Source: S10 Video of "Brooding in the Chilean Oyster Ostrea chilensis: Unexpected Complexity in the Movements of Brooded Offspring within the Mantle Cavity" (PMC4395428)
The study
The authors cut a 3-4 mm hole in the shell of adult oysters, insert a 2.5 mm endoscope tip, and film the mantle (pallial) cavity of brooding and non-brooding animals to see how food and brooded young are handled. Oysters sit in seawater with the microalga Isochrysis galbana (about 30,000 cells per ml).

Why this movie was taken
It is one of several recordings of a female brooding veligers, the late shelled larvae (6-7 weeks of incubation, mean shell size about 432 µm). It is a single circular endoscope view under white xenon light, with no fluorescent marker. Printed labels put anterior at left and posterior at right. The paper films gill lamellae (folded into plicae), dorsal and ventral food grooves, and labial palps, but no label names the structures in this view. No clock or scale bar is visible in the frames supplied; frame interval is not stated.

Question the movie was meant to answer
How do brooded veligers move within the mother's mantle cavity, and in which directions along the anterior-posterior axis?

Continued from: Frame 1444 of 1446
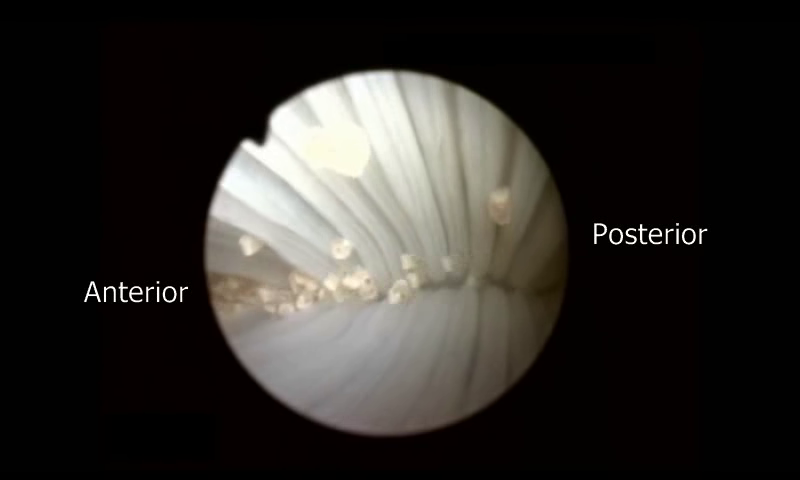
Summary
The mother's gill pumps water, sorts food and houses shelled veligers, which exchange between a groove, probably the dorsal food groove, and the water above the plicae. Times are frame numbers, because no clock or interval is given. Sparse larvae along the groove (1) gave way to mass suspension (by 106) after the gill jerked anteriorly; the same larvae can be recognised across the jerk, so it is not an edit. Veligers then streamed posteriorly in and just above the groove, fast at first (109-421), more slowly and mainly near the groove (421-785), and hardly at all by 829. An anterior bank built up (by 238) and the posterior groove filled. The water over the outer lamella emptied (by about 270), filled (peak about 412) and cleared again (by 643), with only a modest refill afterwards. Larvae above the lamella began moving anteriorly (829-1012), then most moving larvae above and beside the groove did (1012-1444), and the posterior groove was left nearly bare. In oysters generally, lateral cilia drive water and groove cilia carry food anteriorly; both probably move veligers, with velar swimming possible.

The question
The movie shows both directions, mainly in sequence: posterior first, then anterior. Posterior travel dominates near the groove until about 785, passes through a mixed stage (829-1012), and gives way to net anterior travel. Larvae outpace the plicae in both phases. Others hover (421-460, 829), and larvae also move between groove and overlying water. A companion recording of embryos labels both paths at once, anterior along the dorsal groove and posterior above it; here even groove larvae went posteriorly for a long time. Net flux is unmeasured, because larvae cannot be followed through crowded phases. Neither cilia nor velum can be seen, so the driver is unresolved. Posterior movement opposes known groove food transport, consistent with the caption's "counter-current", but arrival at the inhalant area is not shown.

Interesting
1. The net direction reversed without an obvious jerk of the gill. A posterior water current that fades and lets anterior ciliary transport dominate would fit, but larvae well above the groove also turned anteriorly, so the water flow itself may have changed. I am confident of the reversal, not of its cause. Neutral beads and dead veligers, tracked at known depths, would separate flow from swimming.

2. Gill jerks preceded both big fillings of the overlying water (before 106; 319), and sustained narrowing of the plicae accompanied its clearing (from about 418). Small valve closures might launch larvae and gill contraction might clear them, but later lift-off was modest and needed no jerk, and endoscope movement could mimic a jerk. Recording valve gape and pumping together with the endoscope would test this.

3. Some veligers hover and turn while neighbours move (421-460, 829), and some appear as concentric rings (421, 1012). They may be holding station with an extended velum, but eddies and translucent shells could look the same. Confidence is low. High-speed, higher-magnification endoscopy, with anaesthetised larvae for comparison, could resolve velar beating.

